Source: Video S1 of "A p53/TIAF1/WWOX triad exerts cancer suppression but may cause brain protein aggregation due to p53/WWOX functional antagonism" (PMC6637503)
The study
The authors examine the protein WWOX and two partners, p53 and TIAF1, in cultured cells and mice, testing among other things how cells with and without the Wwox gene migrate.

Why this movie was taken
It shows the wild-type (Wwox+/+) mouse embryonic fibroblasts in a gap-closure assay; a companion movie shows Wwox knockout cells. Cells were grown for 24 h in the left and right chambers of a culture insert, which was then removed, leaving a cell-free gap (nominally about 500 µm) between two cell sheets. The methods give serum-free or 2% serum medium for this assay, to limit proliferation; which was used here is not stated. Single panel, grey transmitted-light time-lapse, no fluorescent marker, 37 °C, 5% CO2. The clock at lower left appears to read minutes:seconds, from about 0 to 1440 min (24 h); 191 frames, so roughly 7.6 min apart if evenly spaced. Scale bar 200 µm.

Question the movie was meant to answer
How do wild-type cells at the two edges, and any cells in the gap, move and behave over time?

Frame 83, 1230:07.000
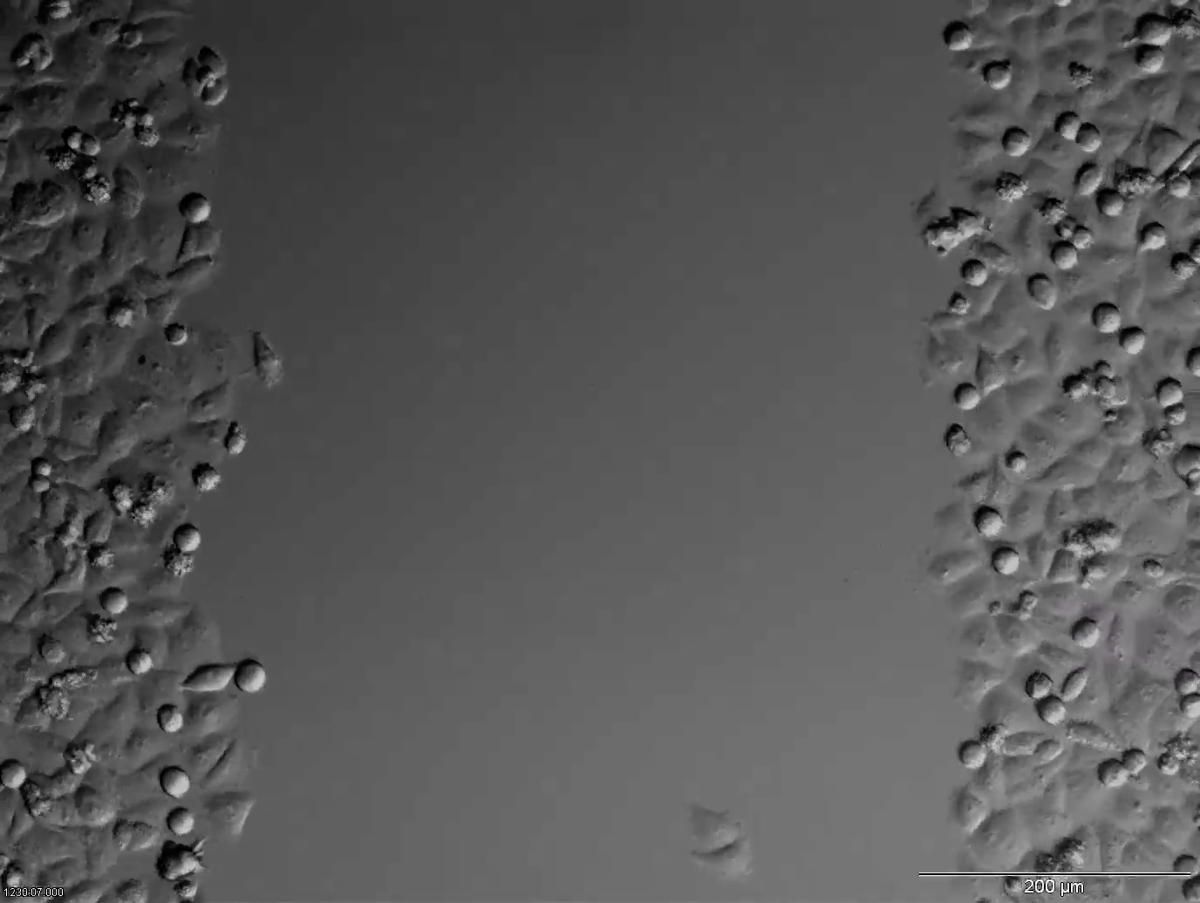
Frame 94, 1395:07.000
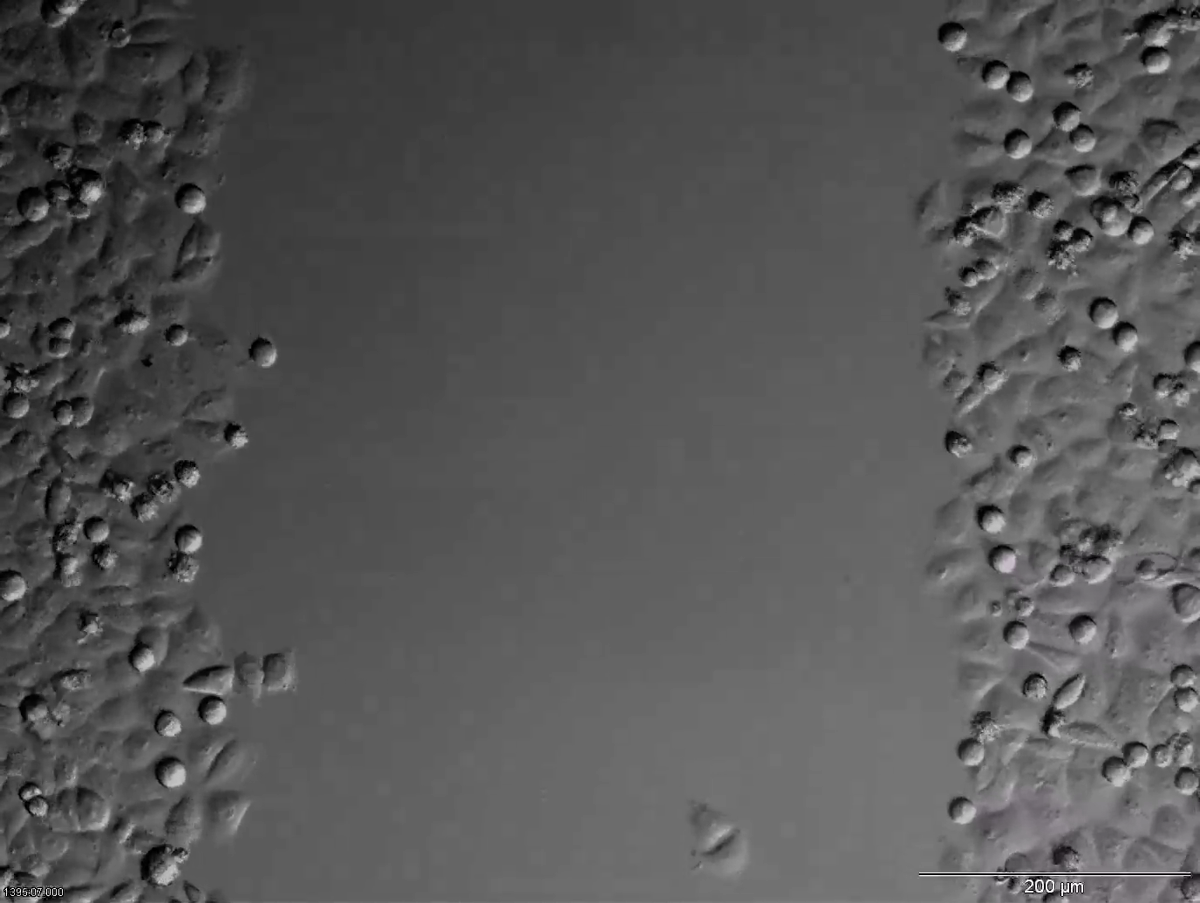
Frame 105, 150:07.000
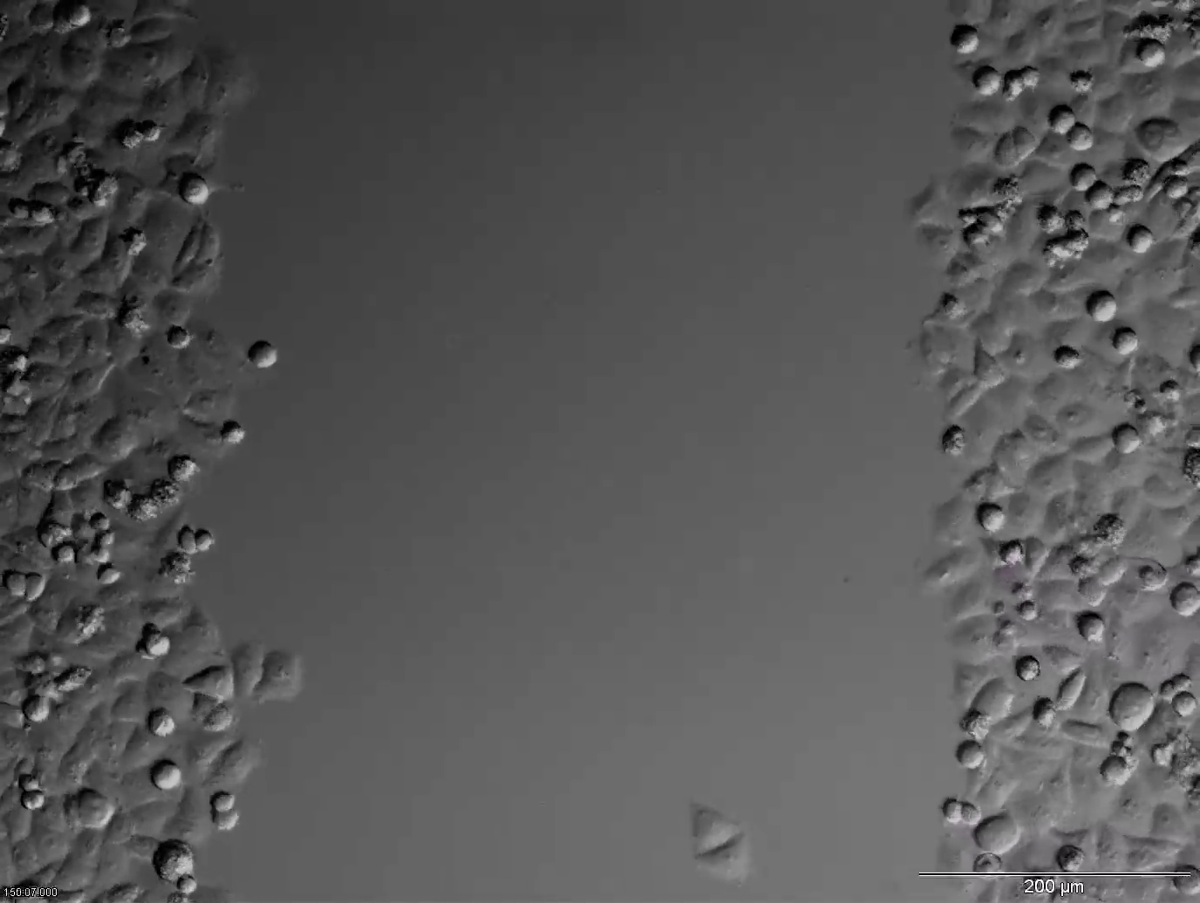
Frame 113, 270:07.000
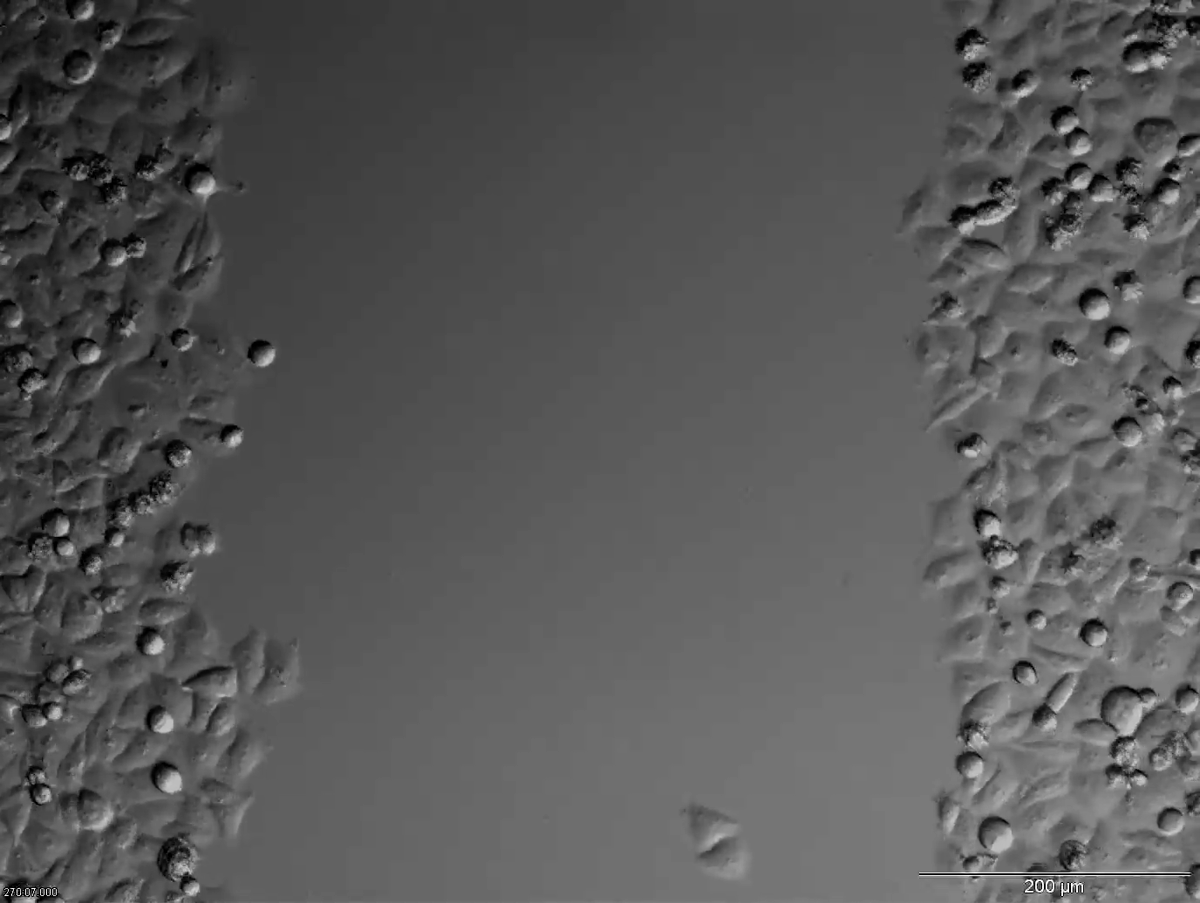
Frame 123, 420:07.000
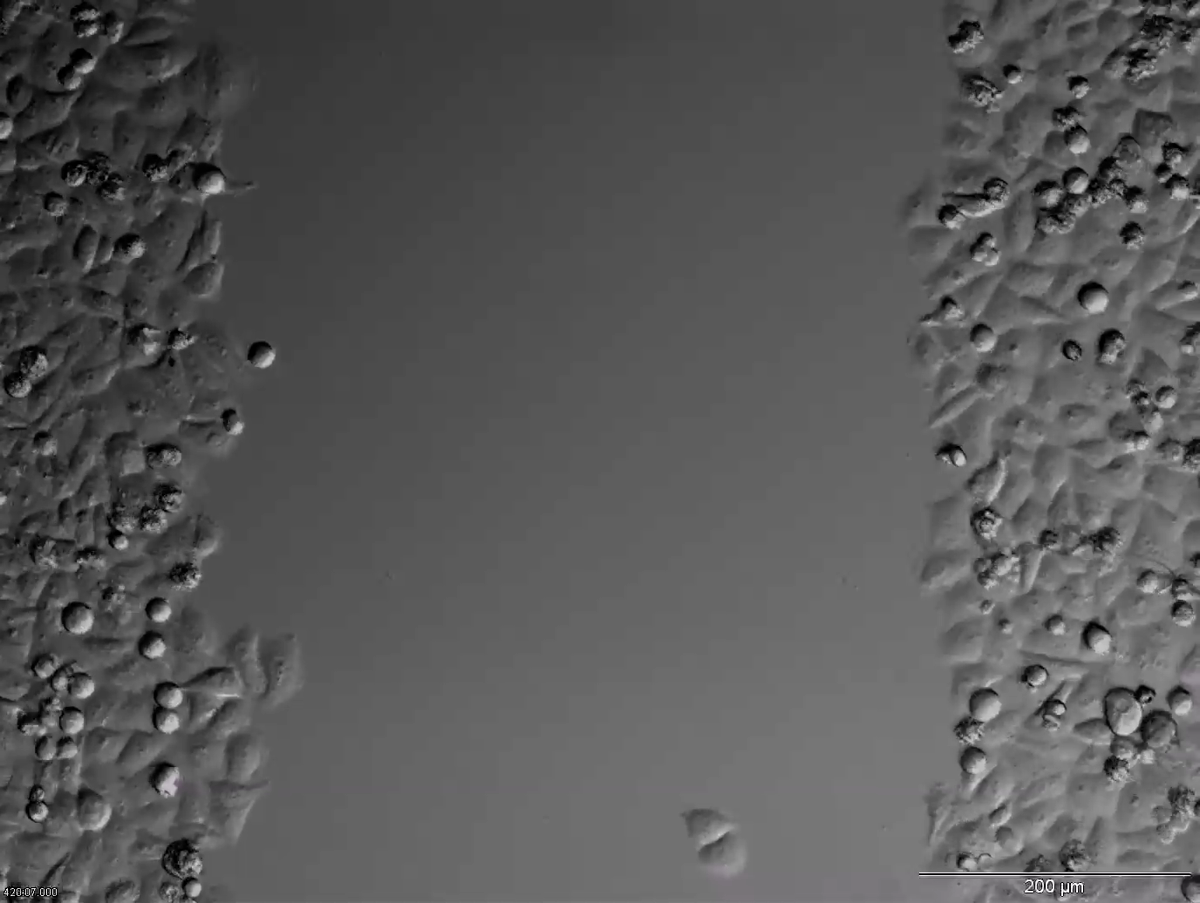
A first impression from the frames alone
Wild-type cells repeatedly split into three bodies at once, some from oversized cells. Seen (frame-by-frame notes): three-way splits by the upper-left oversized cell around frame 80, by the lower bulging cell in the right sheet around frame 114, and again around frames 175 and 189. At least the frame-114 set flattens as three separate cells, which argues against fragmentation. Known: extra centrosomes or polyploidy can produce multipolar spindles. Inference: this control culture may contain polyploid, checkpoint-weakened cells. That would matter in a study involving p53, because 'wild type' may not be p53-normal after passage.

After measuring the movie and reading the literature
Control mouse fibroblasts sometimes split three ways
In one film of "normal" control mouse fibroblasts, 12 rounded cells pinched into three or more bodies at once (7 of 48 clearly scored divisions by a detector that skipped smaller cells, plus 5 found by eye); extra centrosomes or doubled genomes are the likely cause but were not visible, and nothing here tests p53.

What could not be tested comes first. The movie has no label, so nuclei, spindles, centrosomes, DNA content and p53 function are unseen. What follows is about cell shape in one wild-type movie, with one knockout movie for comparison.

A normal animal cell divides in two. In this control culture 12 rounded cells pinched into three or more bodies at once. The clearest is a large isolated cell at the upper left edge: a smooth sphere from frame 73, three bodies at frame 80, then flattening. The reader's frame-114 set is real, and real cases exist at lower left 175 and right sheet 189. Two neighbouring clovers, right sheet 171 and 175, are ordinary divisions touching another round cell, the rival the reader named.

To count, I detected round cells in every frame of both movies and scored shuffled strips of 329 tracks. Wild type gave 7 multipolar among 48 clear divisions; five more were found by eye. The detector missed those five and skipped smaller cells, so 15% is rough and probably high. Multipolar mothers are larger, median 23.0 against 19.3 micrometres (p = 0.0016), but five of twelve are ordinary in size and time spent round is not longer (p = 0.13). The knockout gave 2 of 21 (p = 0.71). Within the same first 24 hours it was 2 of 21 against 0 of 18, so neither a difference nor equality is shown.

The pieces do not always stay apart, in one good and one probable case of twelve. At lower left, three balls become two, then one 21.5-micrometre sphere, near the 23.0-micrometre mother. The fitted volumes do not balance, though fits to touching balls also read low just after the split. At upper left 171, three bodies become one spreading outline. Rejoining is therefore likely but not measured cleanly.

The best explanation is multipolar division, largely of polyploid or centrosome-rich fibroblasts; the cause is inferred. Mouse fibroblasts double their genomes spontaneously, and tetraploid ones are known to divide three ways. The nearest paper opened, PMC3208627, filmed this after induced tetraploidy. What is left as new is only its occurrence, untreated, in these cultures. The step to p53 is weak: tetraploid p53-normal MEFs are multipolar in about 1%, yet p53-normal 3T3 cells in 15-18%.

The source passages, Figs 1 and 2, Fig S1 and the supplement text report none of this, nor a MEF passage number that I could find. The practical point is modest: check ploidy and passage in both genotypes before treating this control as a clean diploid reference. Histone and membrane labels, DNA content and p21 induction would decide. It is a new example of a known behaviour.

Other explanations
1. Two-way division beside an unrelated round cell: true for two look-alikes (right sheet f171, f175); excluded by eye at the mothers shown alone at f80, f146, f164, LL f175 and UL f171. About 5% as the whole explanation.
2. Apoptotic fragmentation: dying cells here turn rough and stay rough, while these lobes are smooth and several spread; it fits single pieces (f114 upper body, LR f171 fourth lobe, debris after f132). About 10%.
3. Failed or slipped mitosis with transient lobing: fits LL f175 and probably UL f171 (2 of 12). About 15% as the dominant description.
4. Stress from imaging, crowding or low serum: the late excess fits (p = 0.036, post hoc) but round time does not (p = 0.13). About 25% as a contributor; needs an unimaged or fresh-serum control, not available.
5. p53 loss in the wild-type line: untested, about 25%. Published multipolar rates in tetraploids: p53+/+ MEF 1%, p53-/- MEF 33%, but p53-normal 3T3 15-18%, so multipolarity does not diagnose p53 loss. My rate is per detected division, not per tetraploid, so it cannot be compared directly. Fig 1c shows a p53 band panel for +/+ MEFs, which does not report function.
6. Codec or splice artefact: splits persist over many frames away from f94/95; under 2%.

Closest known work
NEAREST OPENED: PMC3208627 (passages): time-lapse of tripolar mitosis in tetraploid MEFs and 3T3 cells, with p53 dependence. Same: mouse fibroblasts, three-way division. Differs: tetraploidy induced with cytochalasin B, p53 status known, nuclei and centrosomes examined. Left as new: only that it occurs, untreated, in this Wwox+/+ control (12 cases) and in the knockout (2 cases).
PMC3248137 (passages): over 80% of mitoses after DCB multipolar in mouse fibroblasts (data not shown there). Differs: induced.
PMC13147676 (passages): spontaneous genome doubling in untreated MEFs, mostly cytokinesis failure; a possible upstream source. No multipolar passage returned.
PMC10613160 (passages): late-passage Wwox-/- MEFs are genome-unstable; no multipolar or centrosome result returned. Differs: attributed to knockout.
Abstracts or openings only: PMC4891019, PMC2289843, PMC13325660.

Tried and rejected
Genotype difference: not shown (7/48 vs 2/21, p = 0.71; 12/53 vs 2/21 with the wild-type-only hand-found cases, p = 0.32, biased). Equality is not shown either: matched first 24 h is 0/18 wild type vs 2/21 knockout. Longer mitosis: not shown (p = 0.13). "All from oversized cells": rejected, 5 of 12 ordinary. Size test on the 7 detector cases alone: not run; the p value includes the five found by eye. Volume conservation in the rejoining case: did not balance. Ordinary two-way splits that rejoin: checked; main f85 and knockout f37 separate or overlap, not claimed. Fates from outlines in crowded areas: unreliable. Right-sheet f171 and f175: rejected as multipolar.

